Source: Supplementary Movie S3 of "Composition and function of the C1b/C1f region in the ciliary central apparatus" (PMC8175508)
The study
The authors examine which proteins belong to the C1b/C1f projections of the central microtubules in motile cilia of the ciliate Tetrahymena thermophila, and what these proteins do. They delete or reduce the genes and compare swimming, cilia and ciliary proteins with wild type.

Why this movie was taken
It is one of five high-speed video recordings used to compare ciliary beating between wild-type and mutant cells. This one would be a SPEF2A-coDel cell, in which SPEF2A, the ortholog of Spef2/CPC1, was targeted by the coDeletion method. Single greyscale panel with no fluorescent marker, showing part of one cell with cilia along its edge. 86 frames; no clock or scale bar is visible, and frame rate and scale are not stated in the text available.

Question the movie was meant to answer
How do the cilia of this cell move, in waveform, plane and relation to neighbouring cilia?

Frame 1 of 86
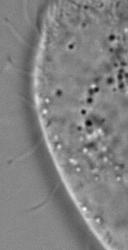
This is the flank of a *Tetrahymena* cell, whose surface carries longitudinal rows of motile cilia, each growing from a basal body anchored in the cortex. Inside each cilium, dynein arms slide nine doublet microtubules past one another, and the axoneme turns that sliding into bending. The central pair and its projections are thought to signal through the radial spokes to decide which dyneins are active and when. A normal *Tetrahymena* cilium makes a straight power stroke through an arc of nearly 180°, then a bent recovery stroke swept parallel to the cell surface (PMC7987202), with neighbours slightly out of step so that waves pass along the row. SPEF2A is studied here as a component of the C1b/C1f region. In *Chlamydomonas*, losing its ortholog CPC1 leaves the waveform normal but halves the beat frequency (PMC7999657), so beat rate is at least as likely to change here as waveform.

At this moment a few cilia stand well out from the cortex, with long gaps between those that can be resolved. One is smoothly curved along its outer length, while a neighbour is straighter and ends in a dark spot, probably where it turns along the optical axis. They are thus caught in different shapes, but one frame cannot separate different beat phases from stalled or uncoordinated cilia. The apparent gaps probably reflect thin focus and motion rather than missing cilia. The smooth cell edge and granule-filled cytoplasm suggest an intact cell.

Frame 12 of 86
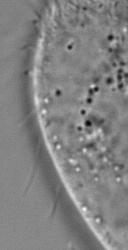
These cilia are actively beating, which rules out the stalled state left open earlier. Toward the top of the flank, extended cilia swing from pointing upward, through roughly perpendicular to the cortex, to slightly downward; this is probably the power stroke, driven by dyneins sliding one set of doublets. By the end, their in-plane length has shortened to dark stubs or spots close to the cortex. The shafts have probably turned along the optical axis as they enter a recovery sweep beside the cell surface, so the beat seems to keep a three-dimensional component.

Neighbours are offset: the lower cilium of this upper group bends out of plane first, while those above are still extended. That ordered lag resembles a metachronal wave, so coordination is not wholly lost here. Farther down, two cilia swing the same way but stay long and gently curved, now angled downward along the flank. The cell body barely moves, so these are real ciliary movements. Without a wild-type comparison, no defect can be assigned.

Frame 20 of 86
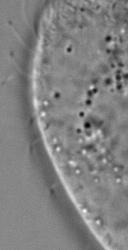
The upper cilia complete their recovery and begin another power stroke, while the cilia farther down pass through most of theirs. In the upper group, dark end-on points first glide close along the cell surface, opposite to the previous swing, then move outward more quickly, and by the end pale, fairly straight shafts are angled up and out. On the best-resolved cilium the point moves from about a fifth to about half of a full shaft length away from the base. It is therefore probably a bend, or a foreshortened outer shaft, rather than simply the tip. In wild-type *Tetrahymena* the recovery bend also shifts from base to tip while the cilium sweeps parallel to the surface (PMC7987202). Dyneins on the opposing doublets probably drive the return, though the movie cannot show dynein switching.

The two lower cilia, long and gently curved before, fold down toward the cortex and shorten to dark stubs while their inner shafts swing back up. They follow the upper group by about four frames. A cilium between the two sets has only just folded to a stub, so it is later than both and breaks a simple progression down the flank. This cell thus retains two-phase, three-dimensional beating; subtler changes in bend shape cannot be judged here.

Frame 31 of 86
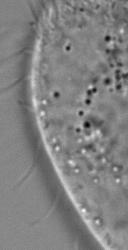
The upper cilia carry out the power stroke they had just begun: long, extended shafts rotate from up-and-out, through roughly perpendicular to the cortex, to angled downward, nearly in parallel. By the end the uppermost of them has already shortened to a dark stub near the cortex while the lowest is still a long shaft. That is the reverse of the order at frame 12, so the phase order within this group is not fixed. The lower pair, their recovery just over, push outward almost together from dark stubs, then swing downward as long, gently curved shafts. Their stroke leans further down the flank: it starts near perpendicular to the cortex instead of up-and-out.

Between these groups, one cilium's dark end-on point creeps upward along the cortex for about ten frames, against the stroke direction, and lifts away only at the end, as expected for recovery. It therefore recovers while the cilia on both sides make power strokes. Neighbouring stretches occupy opposite phases, which could reflect a metachronal wave or simply uneven coordination. Dyneins evidently still power repeated strokes in this cell.

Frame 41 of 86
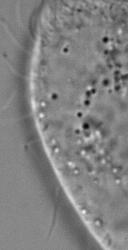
The upper cilia finish one beat and reach the start of the next. Their downward-angled shafts shorten to dark end-on points near the cortex, which travel upward and then outward until pale, fairly straight shafts point up and out. They last held this posture around frame 20, so one beat takes roughly 20 frames, and the repeat suggests that dynein activity still alternates regularly.

The cilium just below them does the opposite. It was recovering during their last power stroke and now makes its own while they recover, passing perpendicular near frame 37 and pointing downward by the end.

In the lower pair, the upper member folds toward the cortex as its inner shaft swings back up, and its dark end then moves outward, about 20 frames after it last did so. Its lower neighbour is still a long shaft, closing down along the flank at the end of its power stroke. The two began their previous strokes within about a frame of each other, so the lower one has since fallen behind by several frames. Neighbours are clearly offset, but no single ordered metachronal wave is evident. Whether this reflects SPEF2A loss needs a wild-type comparison.

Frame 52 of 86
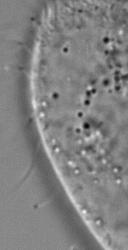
The upper cilia complete another power stroke and turn into recovery: their shafts swing from up-and-out through perpendicular to the cortex, tip slightly downward, then shorten to dark stubs within a few frames. They showed similar end-stroke stubs at frame 12, two beats earlier, supporting a cycle of roughly 20 frames. The stroke takes about eleven of those frames. In this projection the fast stroke and slow recovery described for *Tetrahymena* (PMC12517402) are therefore not obvious.

Nearby cilia keep different time. The one just below ends its power stroke, folds to a stub near frame 49 and begins to creep upward beside the cortex. It was last at this stage near frame 20, so its beat takes about 29 frames, half as long again as that of the upper group.

In the lower pair, the upper member pushes its end outward and down into a long, curved power stroke. Its lower neighbour folds to a stub, swings its inner shaft back up and re-extends about 25 frames after it last did, six or seven frames behind. Cilia on one flank thus differ in beat period, which by itself shifts their phases, but the movie cannot attribute this to SPEF2A loss.

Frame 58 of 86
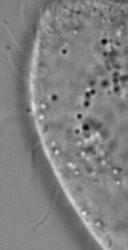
The upper cilia are finishing recovery and have reached the start of another power stroke. Three neighbouring dark end-on points glide upward beside the cortex almost in parallel, then move outward faster until the shafts reappear, fairly straight and angled up and out. They held this posture near frames 20 and 41, so the last two beats took about 20 and 17 frames, and the dynein on-off pattern probably cycles fairly steadily.

The slower cilium just below is still in recovery, its end-on point creeping upward against the cortex. When the upper cilia last held this posture it was pointing downward at the end of its power stroke. Its phase relative to them has therefore changed, as expected if it beats more slowly and is not locked to its neighbours.

In the lower pair, the upper member closes its curved shaft down along the flank, ending its power stroke. Its lower neighbour unfolds from an end-on point into a long, curved shaft, so its stroke comes into the focal plane from outside it. It reaches its neighbour's earlier posture six or seven frames later, about a third of a beat. Phase spacing is uneven, but without wild type it cannot be attributed to SPEF2A loss.

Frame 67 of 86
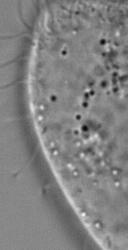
The upper cilia spend this interval in the power stroke, their dyneins rotating long shafts from up-and-out, through roughly perpendicular to the cortex, to slightly downward, over at least nine frames. They are no longer quite in step: the lower members are tilted further down, while a strongly curved cilium nearest the top has only just moved out from the cortex, as it did late in their previous stroke. This graded lag fits local metachrony, but it does not continue down the flank. The next cilium below leaves the cortex only after the upper group has begun its stroke, and is about perpendicular at the end. It last passed perpendicular near frame 37, again a beat of about 29 frames.

In the lower pair, the lower cilium folds from a long curve to a dark stub as its inner shaft swings back up in recovery. Its upper neighbour makes that return early in the interval, then pushes its end-on point outward and down. These back-swings of the inner shaft are about as wide as those of the upper cilia. The pair's whole arc simply leans further down the flank, possibly because their basal bodies or beat planes are oriented differently.

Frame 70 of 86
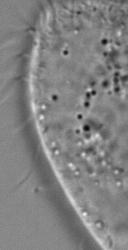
The upper cilia end their power stroke and turn into recovery within about three frames. Their extended shafts tilt downward, then fade to faint streaks, leaving short dark stubs near the cortex. The outer shafts have probably swung out of the focal plane as dynein activity shifts to the opposing doublets. The main members shorten almost together. The strongly curved cilium nearest the top does not share this ending: it straightens while still pointing up and out, then fades, so it probably leaves the focal plane along a different path. The slower cilium below the group is still tilting downward in mid-stroke.

In the lower pair, the upper member draws out into a long, gently curved shaft and closes toward the flank in its power stroke. Its lower neighbour's end-on point moves outward from the cortex, probably the start of its next stroke, about seven frames after the upper member did the same.

The upper stubs return about 20 frames after the last ones, near frames 50 to 51, so the rhythm holds. This stroke lasted roughly 11 frames, about half a beat.

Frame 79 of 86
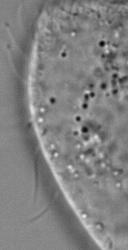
The upper cilia have completed their recovery sweep and are beginning another power stroke. Their dark end-on points barely move at first, then travel up the flank close to the cortex, nearly in parallel. At the end they accelerate outward, and pale, fairly straight shafts point up and out. Staying near the surface probably limits backward drag before dyneins drive the extended stroke. This posture returns about 21 frames after frame 58, and the recovery took roughly nine frames after an 11-frame stroke, so the phases are nearly equal in length in this projection.

The slower cilium below this group ends its power stroke instead. It folds down to the cortex, shows as a dark stub by about frame 76 and only then starts to creep upward. It was at this stage near frames 20 and 49, so its third beat again takes about 29 frames.

In the lower pair, the upper member closes its curved shaft along the flank, ending its power stroke. Its neighbour's end-on point moves outward and down while a long shaft unfolds from near end-on, so its stroke again enters from outside the focal plane. Its lag remains about seven frames, as in the previous beat.

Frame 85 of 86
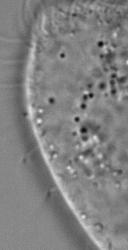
The upper cilia are about halfway through another power stroke: their dyneins rotate several pale, fairly straight shafts from up-and-out to roughly perpendicular to the cortex, nearly in parallel. A strongly curved cilium nearest the top again swings out from the cell edge only now, so its lag does recur from beat to beat.

The cilium below does not keep such a fixed relation. Its end-on point is still creeping upward along the cortex in recovery, whereas during the upper group's last stroke it was making a power stroke of its own. Its roughly 29-frame beat has slipped it to a different phase.

In the lower pair, both shafts shorten to dark stubs as their inner shafts swing back up, the upper member only about two frames before its neighbour. The upper end-on point then moves outward, about 23 frames after it last did. The upper member's latest beat was therefore longer than its earlier 20 frames, which lets the lower one almost catch up from seven frames behind.

Overall, this cell keeps rhythmic, three-dimensional beating, but neighbouring cilia differ in period and are only loosely coordinated. Judging any effect of SPEF2A loss requires wild-type recordings with known frame rate.

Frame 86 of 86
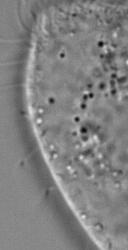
The upper cilia carry their power stroke just past perpendicular to the cortex: in this single frame their nearly parallel shafts tilt slightly downward, while the strongly curved cilium nearest the top swings further out, still lagging. Dyneins are probably still driving the same bend, with no sign yet of a switch to recovery.

The cilium below them, which had been creeping along the cortex, now moves its end-on point outward as well as upward, so it is probably nearing the end of recovery as its neighbours pass mid-stroke. In the lower pair, the upper member pushes its end-on point out and down, as at the start of its earlier strokes, while its neighbour's stub shifts slightly out and up, consistent with recovery.

The cytoplasmic granules stay put, so these are ciliary movements. The movie ends with every resolved cilium still beating but with neighbours at different stages; one frame adds nothing about SPEF2A's role.

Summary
Each cilium on this *Tetrahymena* flank is an axoneme in which dyneins slide doublet microtubules, and alternating dynein activity is thought to produce stroke and return. The central pair and its projections are thought to help control that alternation.

The upper cilia swing long, fairly straight shafts from up-and-out, through perpendicular to the cortex, to slightly downward (frames 20–31 and 58–70). They then fold to stubs, and dark end-on points, probably bends or foreshortened shafts, travel back close to the surface. The up-and-out posture recurs near frames 20, 41, 58 and 79, so one beat takes about 17–22 frames. Stroke and return each take roughly half of it.

The cilium just below beats more slowly, with matching stages near frames 20, 49 and 78, about 29 frames apart. The lower pair beats with more curved shafts, in 19–26 frames. Granules keep their relative positions while the whole cell drifts slightly, so the beating is ciliary. Power stroke and recovery are inferred from shape, not from swimming.

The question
The movie answers this partly. The waveform has two phases: an extended swing (frames 20–31, 58–70, 79–86) and a return near the cortex (12–20, 70–79). The plane is three-dimensional, because shafts shorten to end-on points or stubs; the out-of-plane path itself is not resolved. In projection the upper cilia swing from about 50° above perpendicular to about 20° below, and the lower pair from near perpendicular to about 40–55° below. Neighbours in the upper group move nearly together, though the order in which they end the stroke reverses between frames 12 and 31. Farther down, phases slip from beat to beat, so no single metachronal wave is seen.

The movie listed first, probably wild type, shows cilia along the flank lying back and rising more nearly together, about every 15 frames. This is one cell, matched by file order, with unstated frame rate. It is a lead and not proof that SPEF2A loss slows or uncouples beating.

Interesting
First, neighbouring cilia on one flank beat at about 20 and 29 frames. In *Chlamydomonas*, loss of the SPEF2 ortholog CPC1 halves beat frequency but leaves the waveform normal (PMC7999657), so uneven slowing might reflect uneven loss of C1b function; local load or a damaged cilium could also explain it. I am fairly sure of the difference and unsure of its cause. Beat periods of many cilia per cell, with known frame rate, in wild type and mutant, would test it.

Second, the lower pair's arc leans further along the flank than the upper cilia's, although its inner shafts swing back about as widely. In wild-type *Tetrahymena* the power stroke spans nearly 180°, and cilia lacking Ccdc113 sweep a smaller angle and lean toward the posterior (PMC7987202). The lean here may be a defect, or may come from basal body orientation or cell curvature. Three-dimensional imaging of cilia at matched positions would decide.

Third, the lower pair's lag grew from about one frame to six or seven when the lower cilium took a beat of about 25 frames, then shrank to about two when the upper one took 23. Coupling between them is probably loose. The movie listed second, probably CFAP69-KO, also has a cilium whose beat varies from about 19 to 25 frames, so this need not be specific to SPEF2A. Phase tracking over many beats, with medium viscosity varied to alter hydrodynamic coupling, would test it.

